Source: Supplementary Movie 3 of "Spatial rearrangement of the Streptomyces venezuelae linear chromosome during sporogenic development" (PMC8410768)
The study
The authors examine how the linear chromosome of the filamentous, spore-forming bacterium Streptomyces venezuelae is organised during development, and what the segregation protein ParB, the condensin SMC and the DNA-binding protein HupS do in it.

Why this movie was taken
It is one of four matching time-lapses (wild type, hupS, smc, and hupS smc double mutant). This one is the smc deletion strain TM012. It carries HupA-mCherry, which marks nucleoids (DNA), and FtsZ-YPet, which marks the cell-division protein FtsZ and its Z-rings; both are extra gene copies. By their names, red/magenta should be HupA-mCherry and green FtsZ-YPet; the blue is probably the transmitted-light (DIC) image, but the colour key is not stated. Spores were loaded into a microfluidic plate at 30 °C in MYM medium, changed to spent medium after 3 h of preincubation. One field, one image every 10 min, 90 frames (about 15 h if none are missing). The scale bar is given as 5 µm; no clock is visible in the frames checked.

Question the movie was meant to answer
Without SMC, how do the nucleoids and FtsZ signals look and change over time along the hyphae?

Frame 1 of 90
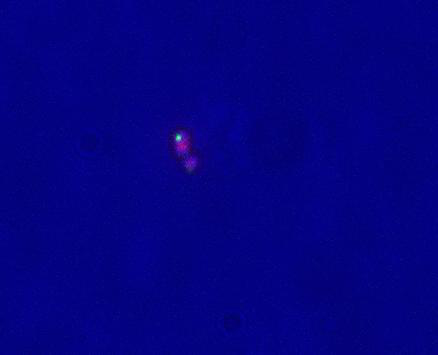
Streptomyces venezuelae begins as a spore holding a compacted linear chromosome, then grows by tip extension into hyphae whose many chromosome copies share one cytoplasm. When nutrients run down, signalled here by spent medium, hyphae normally stop extending and FtsZ assembles ladders of regularly spaced Z-rings. ParB bound near the origins helps space the chromosomes and, in bacteria generally, loads SMC, which draws the two chromosome arms together; HupS adds compaction. Septa then close between separated nucleoids, giving each spore one genome. Deleting smc tests how much of that compaction, and the matching of Z-rings to gaps in the DNA, depends on condensin, with HupS still present.

At the start, the system is a spore-sized pair of touching bodies with no hypha, probably two spores still attached or one spore just beginning to germinate. HupA-mCherry fills much of the larger body and is fainter in the smaller, so both probably contain DNA, though no internal nucleoid structure is resolved. FtsZ-YPet forms one compact focus near the outer end of the larger body, away from the junction. That is no ladder, and probably reflects FtsZ carried over from sporulation or a local cluster, although autofluorescence of the spore could contribute. The surrounding medium is still uncolonised.

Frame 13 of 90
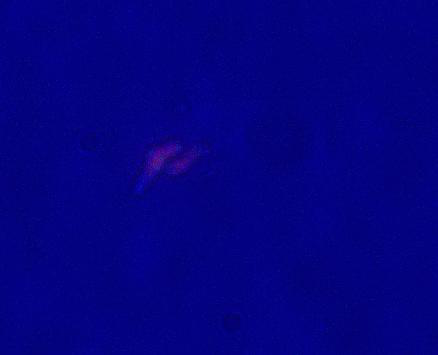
Both bodies germinate over roughly two hours, so they are at least two separate viable units, which settles the doubt in the first note in favour of attached spores. They first swell and rotate to lie side by side, probably as spores take up water and restart metabolism. HupA-mCherry in the larger body resolves into two lobes by about frame 5, so that body holds two nucleoids or is itself a pair of spores. Each body then grows from one end. The larger sends out a narrow germ tube by about frame 11, and the smaller elongates the opposite way. In Streptomyces, DivIVA at the tip directs this wall synthesis.

HupA-mCherry changes from compact spots to a broader, dimmer signal, consistent with spore chromosomes loosening and the protein being diluted by growth, though bleaching may contribute. It stays mostly in the spore bodies, and the new tube's end is nearly DNA-free, so extension is running ahead of the chromosomes.

The FtsZ-YPet focus weakens into small transient spots, then disappears, fitting leftover sporulation FtsZ dispersing. Early outgrowth clearly does not require SMC.

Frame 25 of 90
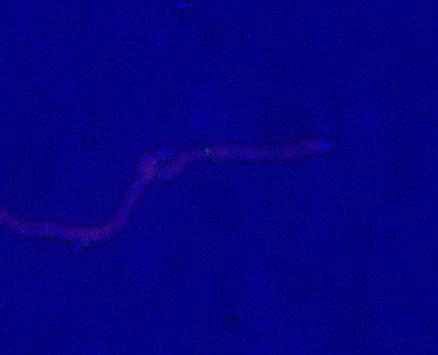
The germlings have become fast-growing vegetative hyphae over these two hours, with both tips advancing further per interval as time goes on; the one from the larger spore passes out of the field. Probably, the longer cytoplasm supplies more wall precursors to each tip. Around frames 21–23 this hypha's apex seems to split: a short stub remains where the tip had been, while a neighbouring apex grows on. In Streptomyces, part of the DivIVA complex can separate and seed a branch, which would explain this.

HupA-mCherry now fills both tubes almost continuously behind short DNA-poor tips, so chromosomes have followed growth without SMC, presumably replicating as they spread. Parts of the old spore bodies have lost signal. The uncompacted pattern is expected of vegetative hyphae, so it is not yet an smc defect.

FtsZ-YPet is faint and changeable near the larger spore; one weak spot in the other hypha could be an early cross-wall. No ladder has formed.

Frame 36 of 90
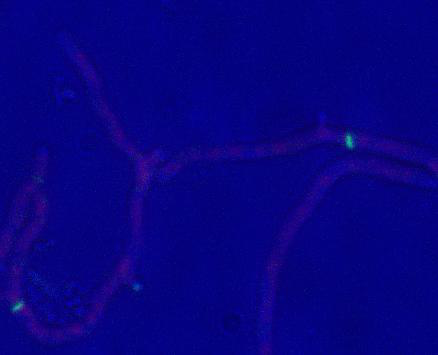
The germlings are now becoming a branching mycelium, still in vegetative growth. A new tip emerges from the larger spore's body by frame 34 and more than doubles its length in about 20 minutes, while a small bud appears on the other hypha. Another hypha grows into view and bends alongside it; its origin is unseen. The older hypha on the larger spore's side bends and shifts, probably buckled by growth in the confined chamber. The stub from the earlier apex split has not grown, so its tip machinery probably stalled; it carries a compact FtsZ-YPet focus at its end from about frame 28, perhaps an FtsZ cluster stranded there, although autofluorescence could contribute.

FtsZ-YPet also assembles two solitary rings, one per original hypha. Each follows faint, changeable patches and is bright by frames 34–36, lying across the hypha. Isolated rings suit vegetative cross-walls, which in Streptomyces divide hyphae into multigenomic compartments, though closure is not visible. The weak spot at frame 25 was elsewhere and faded, so it was no early cross-wall.

HupA-mCherry stays continuous and enters the new branch, so DNA still spreads without SMC; sporulation has not begun.

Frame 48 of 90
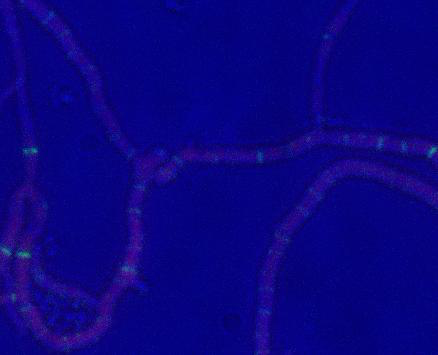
The mycelium is still growing vegetatively, but FtsZ is now assembling at many more sites. Rings mature one by one: one beside the larger spore body brightens by frame 40 and then dims, and another near the stalled stub peaks at frame 46. The two earlier rings have faded to weak bands at roughly their original places. This rise and decline fits FtsZ leaving as cross-walls are built, though septa are not resolved and incomplete rings could also disassemble. Other rings last longer, so timing is local.

By frame 48, several fainter FtsZ-YPet bands lie along the older hyphae, closest together beyond the new branch. Their uneven spacing and brightness do not yet make a sporulation ladder, but an early stage cannot be excluded.

The former bud grows out of the field as a slender branch within about 80 minutes, while older hyphae thicken. HupA-mCherry brightens there yet stays nearly continuous, suggesting that DNA or HupA accumulates without clear nucleoid separation; an smc defect cannot yet be judged.

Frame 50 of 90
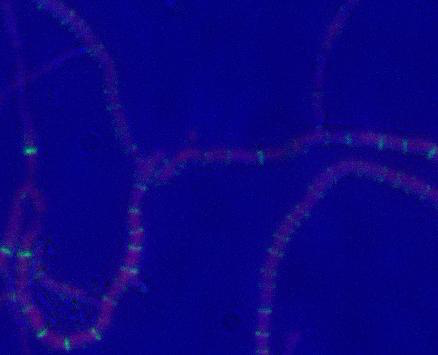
Sporulation-type division has probably begun in the older, thicker hyphae. Within 20 minutes, FtsZ condenses into many closely spaced bands at once: several below the spore bodies, three bright ones around the bend of that hypha, and more in the separate curved hypha. Faint bands seen at frame 48 beyond the branch have mostly sharpened in place, so they were probably an early ladder. A small focus shift may add crispness, but not new sites. In Streptomyces, diffuse FtsZ filaments coalesce into such ladders as its level rises; spacing and brightness remain uneven here.

Division is not synchronous: slender hyphae have few or no bands, and three solitary bright rings persist, probably vegetative cross-walls. One thin tip still extends, reaching an older hypha that bends away, probably pushed.

HupA-mCherry remains nearly continuous through the banded stretches, so Z-ring placement starts before nucleoids visibly separate and without SMC. Whether segregation follows is still open.

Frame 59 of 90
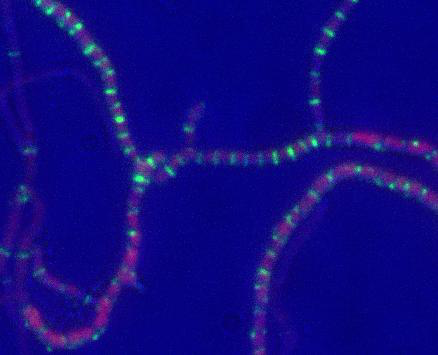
Sporulation-type division now spreads through most of the mycelium, one stretch of hypha at a time. The hypha running up from the central junction gains a ladder by frame 53, the connecting hypha by about frame 55, and the slender branch soon after. A short side branch elongates, then forms its own ring. Such stepwise timing suggests that cross-walled compartments commit separately, probably as each accumulates enough FtsZ.

Two early-banded stretches are already past this stage. Beyond the slender branch, crisp rings are lost within 20–40 minutes, and those around the bend shrink to spots by about frame 57, while HupA-mCherry brightens in both. Around the bend, a gap in the DNA stays at each early ring site even where FtsZ has faded, so these rings probably did their work instead of failing. Their wide spacing leaves long blocks of DNA between them; septum closure is unresolved.

In the curved hypha, many bands become dots or edge foci, from constriction or ring breakdown. HupA-mCherry looks patchier between rings, perhaps the start of nucleoid separation, although overlapping FtsZ-YPet could mask DNA. Without SMC, ladders still assemble, but spacing and intensity stay uneven; blaming SMC requires the wild type.

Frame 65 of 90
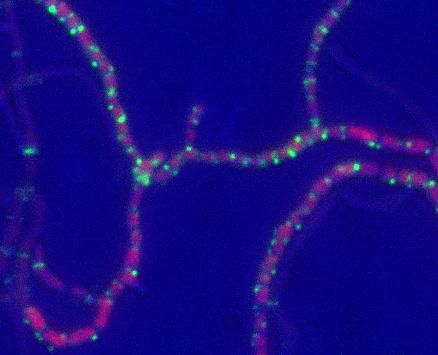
Sporulating hyphae are moving from crisp rings to compact FtsZ foci and separated nucleoids. Over this hour FtsZ-YPet loses its crossbands stretch by stretch, from about frame 62 in the upper and connecting hyphae, leaving dots that often sit at the hyphal edge. The signal narrows across each hypha gradually, over tens of minutes, as a constricting ring would, but it ends off-centre. Either the rings close unevenly or the last FtsZ is a one-sided remnant.

HupA-mCherry now shows beads with real gaps, clear around the bend and in the outer curved hypha, which strengthens the earlier hint of segregation: chromosomes can at least partly separate without SMC, perhaps helped by ParB and HupS. Bead lengths vary. Around the bend and beyond the slender branch, bright DNA forms long blocks bounded by gaps at the early ring sites, with no lasting ring inside them. These are probably widely spaced compartments holding several chromosomes, or poorly compacted nucleoids. Septa remain unresolved.

Other parts lag: the short side branch gains FtsZ foci at its base and toward its tip, the slender branch gains a band at its base, and a thin new hypha still extends nearby.

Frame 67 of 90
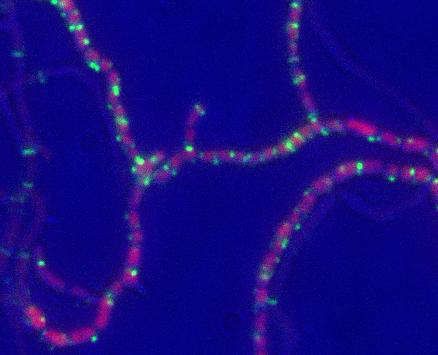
Nucleoid separation continues over these 20 minutes and reaches the hypha above the central junction, where HupA-mCherry breaks into clearer beads. This hypha was a smooth curve and now kinks sharply between two beads, next to an FtsZ-YPet focus. It may be bending at a new septum between prespores, though septa are not resolved and movement of connected hyphae could also buckle it; the slender branch swings over in the same period.

FtsZ does not change in one direction everywhere. In the connecting hypha beside the slender branch, edge dots give way to short crossbands, so a dot is not always the end state; some probably belong to rings seen tilted or still being remodelled. The long HupA-mCherry blocks persist, so those compartments have not resolved their DNA.

Thinner, dimmer hyphae lag: hazy FtsZ-YPet patches there condense into narrow bands, and a tiny side projection on the curved hypha gains one. These isolated bands could be cross-walls or early sporulation rings.

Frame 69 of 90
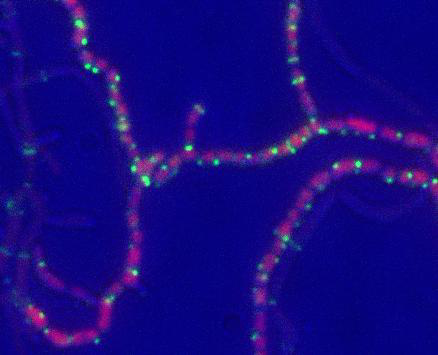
Sporulating hyphae are remodelling their division rings while nucleoids sharpen only gradually. In the connecting hypha, the short FtsZ-YPet crossbands seen at frame 67 collapse within 10 minutes into compact dots, some at the edge. This fits rings breaking down or closing unevenly, so those crossbands were short-lived. HupA-mCherry beads are somewhat more distinct there, but the long blocks around the bend and beyond the slender branch remain unresolved, so DNA partitioning is still uneven without SMC.

The hypha above the central junction develops a more zigzag course, its outer part shifting sideways between beads. That strengthens the idea of hinges at septa between prespores, although septa remain unresolved and pushing could contribute.

Meanwhile, a thin tip in the neighbouring dim mycelium extends steadily with little HupA-mCherry, so vegetative growth continues beside sporulation. A transient FtsZ band appears across the faint hypha alongside the curved one; the band I assigned to a side projection probably belongs to this hypha instead, and it fades.

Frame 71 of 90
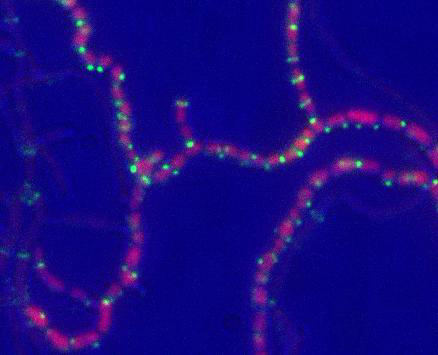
Sporulating hyphae are still partitioning DNA, and a stretch that had lagged is now catching up. Near the base of the slender branch, HupA-mCherry was one long, smooth segment without internal FtsZ-YPet; by frame 71 it has divided into shorter beads and a new FtsZ band lies across it. Division sites are therefore still being added while neighbouring rings have already become dots.

Beyond this branch, four edge dots, now more evenly spaced, flank DNA that includes the persistent long block. FtsZ therefore remains in that stretch after the crisp rings have gone, but no complete ring crosses the block and its DNA stays uncut.

The connecting hypha turns wavy within one interval, swinging the short branch upright, while the zigzag hypha kinks further with a clear HupA-mCherry gap at one bend. Growth or tension in the network acting on hinges between prespores could explain both; septa remain unresolved. Meanwhile, the thin tip advances almost to the older hypha, so vegetative growth persists.

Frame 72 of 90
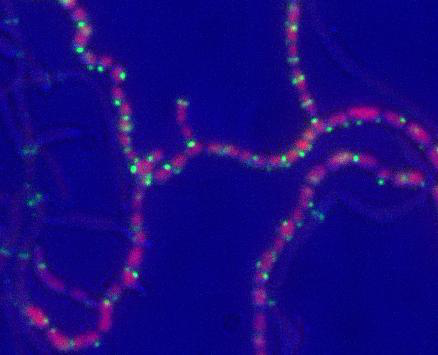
The sporulating hyphae mainly flex this time, with little further division. In the curved hypha, the outer stretch shifts back toward the arch, which becomes steeper, and the dip beyond it deepens. The HupA-mCherry beads keep their order and nearly their lengths, and most FtsZ-YPet foci move with them, so bending at DNA-poor joints explains this better than chromosomes sliding inside a rigid tube. That extends the hinge idea from the zigzag hypha, but compression by out-of-view growth could also buckle an undivided hypha, and septa remain unresolved. The gap beyond the outermost bead widens and a bright FtsZ focus disappears at the field edge, probably by leaving view.

Beyond the slender branch, the long DNA block stays uncut while one flanking focus dims slightly. Clearer gaps border it than interrupt it, so partitioning there has stalled or is slower than 10 minutes can show. Whether missing SMC causes this still needs the wild type.

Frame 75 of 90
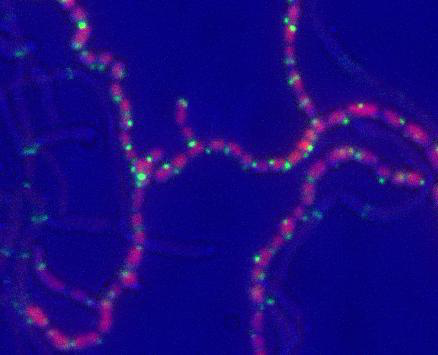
Sporulating hyphae are still moving FtsZ between sites, and some lagging DNA is now being divided. Along the long uncut block beyond the slender branch, the flanking FtsZ-YPet foci vanish within 10 minutes. A new focus then appears near the block's middle and brightens. It may mark another division attempt, but it is a single dot rather than a band across the hypha, and the HupA-mCherry there is still unbroken. On the curved hypha's arch, one focus becomes two and then dims, while a band forms at a joint just below.

In the connecting hypha, a long HupA-mCherry segment beside the short branch resolves into two beads with FtsZ foci at their edges. Partitioning is thus slow and local without SMC, but not blocked.

In the dim mycelium, the thin tip crosses the older hypha and keeps extending quickly with almost no HupA-mCherry. A hazy FtsZ patch near its base condenses into a band, probably a cross-wall, and new haze appears in two other faint hyphae, perhaps the first stage of ring assembly.

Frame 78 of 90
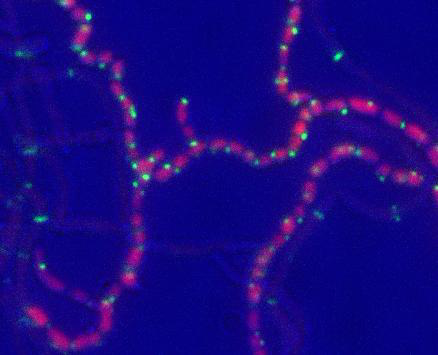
The sporulating hyphae keep bending at DNA-poor joints, now most strongly at the base of the slender branch. This stretch starts fairly straight, bows within 10 minutes and is folded almost to a right angle by frame 78, while its HupA-mCherry beads keep their order. Flexible joints between prespores under compression remain the likeliest cause; septa are still unresolved. Below the curved hypha's arch, the gap between two beads also becomes clearer.

The long block beyond the slender branch stays uncut. Its FtsZ-YPet focus does not stay at the middle but dims and ends up near the outer end, so my reading of a mid-block division attempt is weakened.

In the faint hypha beside the slender branch, FtsZ haze condenses into a band and then a compact bright signal within 30 minutes, supporting haze as a precursor to ring assembly. Several thin hyphae still extend; one reaches the curved hypha, and another tip emerges from beside or beneath it, so vegetative growth continues around sporulating cells.

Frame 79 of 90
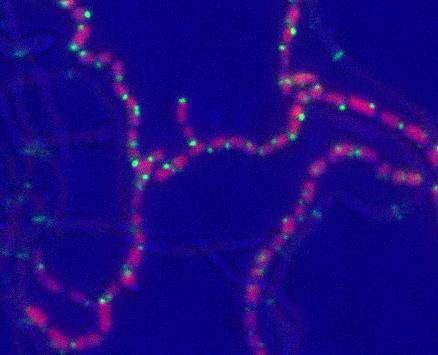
The main change is mechanical: sporulating hyphae are being pushed into a tighter fold at the base of the slender branch. The upper connecting hypha and its junction move toward the branch within 10 minutes, while the branch's outer beads barely move. The HupA-mCherry bead in between keeps about the same length but is carried up beside its neighbour rather than lying below it. One joint therefore seems to take most of the compression, which supports weak links between prespores. The two cells may now overlap, or their link may be partly separated; septa are too poorly resolved to tell.

Nucleoids divide little further without SMC. The long block beyond the branch remains uncut, its FtsZ-YPet focus still near the outer end, and beads in the curved hypha keep their order and gaps. Bands in the faint hyphae, including the compact one beside the slender branch, look weaker, but hyphal outlines change in clarity too, so a focus shift could explain this as well as ring breakdown.

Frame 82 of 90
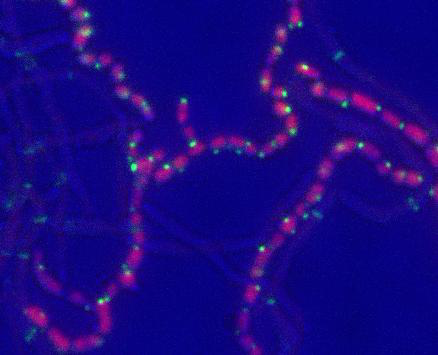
Sporulating chains are now coming apart, so some joints must be completed divisions. At the base of the slender branch, the fold opens within 10 minutes, by frame 80, at two joints: between the branch and its lowest bead, and between the connecting hypha and the junction bead. The stretch carrying the long uncut block leaves with both of those beads, and the bead folded beside its neighbour at frame 79 is now its free end. The branch and the connecting hypha are left lying end to end, probably touching rather than joined. By frame 82 the hypha above the central junction also breaks between two beads, and its upper part swings aside.

A thin vegetative hypha had grown against the flank of this hypha and lies at the break, so its growth probably supplied force to a joint that wall hydrolases had weakened. The end beads keep their HupA-mCherry, so they probably stayed sealed, which implies closed septa at these breaks. Separation therefore occurs without SMC, even while the long block remains undivided.

FtsZ-YPet becomes hazier over several beads of the broken hypha, from ring disassembly or tilting out of focus. Another thin hypha extends toward the central chain.

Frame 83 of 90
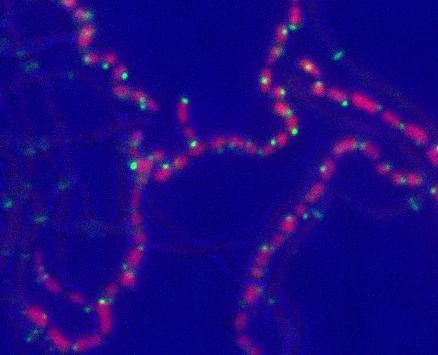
The thin hypha now grows through the break above the central junction, keeping its two sides apart, while no further joint opens. The end bead of the upper piece shows clear HupA-mCherry right to its tip. DNA kept at both exposed ends for another 10 minutes supports closed septa there rather than torn, leaking cells.

In that upper piece, the FtsZ-YPet haze becomes discrete foci again while its beads also sharpen, so the haze at frame 82 was mostly the loose chain tilting out of focus, not ring disassembly. The focus in the short stub across the break weakens, and one at the arch of the curved hypha dims; either could be FtsZ leaving a finished site, but tilt could do the same.

The long block on the detached chain and those around the bend remain undivided. Cells are therefore separating from one another while some compartments still hold unpartitioned DNA, leaving pieces of unequal length without SMC.

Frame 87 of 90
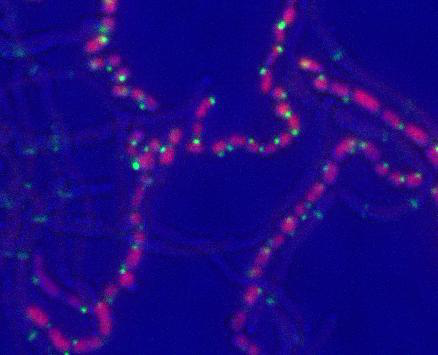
The sporulating network keeps fragmenting, and the connecting hypha is now breaking near the base of the short branch. The thin hypha that passed through the earlier break reaches the short branch by frame 84; the branch tilts away from it by frame 85, and the tip emerges on the far side by frame 87. The joint beside the branch base stretches over the same 20 minutes and has opened by frame 87, with the two HupA-mCherry beads on the junction side swung upright as a pair. The gap between the branch's base bead and the next widens too, so a second joint there may be giving way. This timing suggests that tip growth pushed apart a hydrolase-weakened wall. Both exposed beads keep their DNA, again implying closed septa.

The upper detached piece pivots at one joint while its lower beads barely move, so its joints differ in flexibility.

FtsZ-YPet foci persist beside many beads, including near the new break, so separation does not await complete FtsZ loss. One focus at the end of a long block at the bend fades, by disassembly or tilt. The long blocks remain undivided: without SMC, the chains separate before all their DNA is evenly partitioned.

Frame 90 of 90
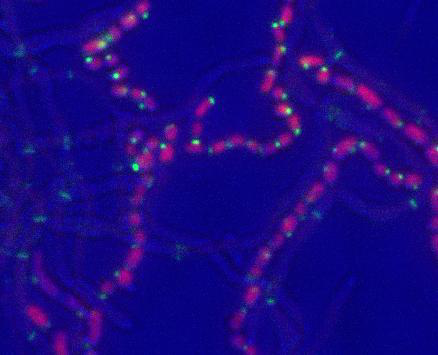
The sporulating network is still fragmenting: the chain now parts from the long blocks at the bend. The gap below its last small bead widens over 20–30 minutes as the bend slides partly out of view. A thin hypha grows across this spot meanwhile and may push, but a hydrolase-weakened joint is probably needed too. HupA-mCherry remains on both sides, again suggesting closed septa. The upper detached piece opens at its elbow, and a beaded chain swings into view at the field edge.

In the slender branch, one FtsZ-YPet focus becomes a pair across the cell, probably a ring turned edge-on. Some late foci are therefore still rings.

Another thin hypha arches across to the slender branch within 30 minutes, almost without visible HupA-mCherry, so vegetative growth outlasts sporulation elsewhere.

Without SMC, ladders form, most DNA separates and chains fragment, yet bead lengths stay uneven and the long blocks uncut. Whether this reflects poor compaction or misplaced rings, and how much is due to SMC, requires the matching wild-type movie.

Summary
Spores germinate into hyphae whose many chromosomes share one cytoplasm. Sporulating hyphae then use FtsZ ladders to divide this cytoplasm into prespores. Two attached spore bodies germinate by about 2 h (frame 13), and their branching mycelium fills with nearly continuous HupA-mCherry. Solitary FtsZ rings, probably vegetative cross-walls, appear near 6 h (frame 36). Ladders form in the older, thicker hyphae around 8 h (frame 50), then stretch by stretch in others until about 10 h. Around the bend, DNA gaps are left at the early ring sites by about 9.5 h (frames 57–59). By about 11 h (frames 65–69), crisp rings have given way to dots and short bands, and HupA-mCherry forms beads in most stretches. Chains bend at DNA-poor joints and break from about 13.2 h (frame 80) to the end (14.8 h), implying closed septa at those joints.

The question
Partly answered. Without SMC, nucleoids stay almost continuous while ladders assemble (frame 50), then resolve into beads with real gaps (frames 57–90). Some long blocks never divide (frames 69, 79 and 90). FtsZ ladders form at different times in different stretches, mostly become dots by frame 69, and foci persist beside beads after chains separate. SMC is therefore not essential here for ladders, visible nucleoid separation or chain breakage.

The matching wild-type movie shows one hypha forming 16 rings nearly at once, with spacing that varies by about 10% and round beads that vary by 7–13%. In the mutant, ring spacing varies by about 10% in the connecting hypha, 20% in the upper hypha and 20–30% around the bend and in the curved hypha. Bend beads vary by about 30% in length, and the longest are about twice the connecting hypha's mean. FtsZ narrows across the hypha over roughly 100 minutes in both strains. Irregular spacing is thus the clearest difference, but it is absent from some mutant stretches and only one wild-type hypha was compared. Other work reports that SMC is needed for efficient compaction, and that its loss slightly delays septation and Z-ring disassembly (PMC12511625); this movie cannot confirm a delay. Septa are unresolved.

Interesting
First, the earliest ladders leave some of the longest compartments. Gaps bordering the long blocks lie at the early ring sites, and no lasting ring forms inside the blocks. Wide early spacing could therefore fix compartment size before DNA condenses. I am moderately confident. Tracing each ring to its final septum with a membrane dye, in wild type and mutant, would test this; DNA staining or origin labelling would show whether long blocks hold several chromosomes.

Second, chains fail at particular joints while FtsZ foci remain nearby. A thin vegetative hypha lies at three of the breaks as they open: above the central junction, beside the short branch and at the bend. Growing tips probably push apart joints already weakened by wall hydrolases. The breaks and the contact are clear, the force is inferred. Hydrolase mutants and altered chamber confinement could separate these effects.

Third, thin hyphae keep extending with little HupA-mCherry beside bright sporulating chains. The wild type shows the same contrast, so it is not an smc effect. Thin hyphae may contain less DNA, or simply less HupA, and could live on nutrients released by older hyphae. Continued growth is certain, but focus and hyphal thickness affect brightness. A DNA dye imaged in z-stacks would test DNA content; controlled medium flow would test feeding.

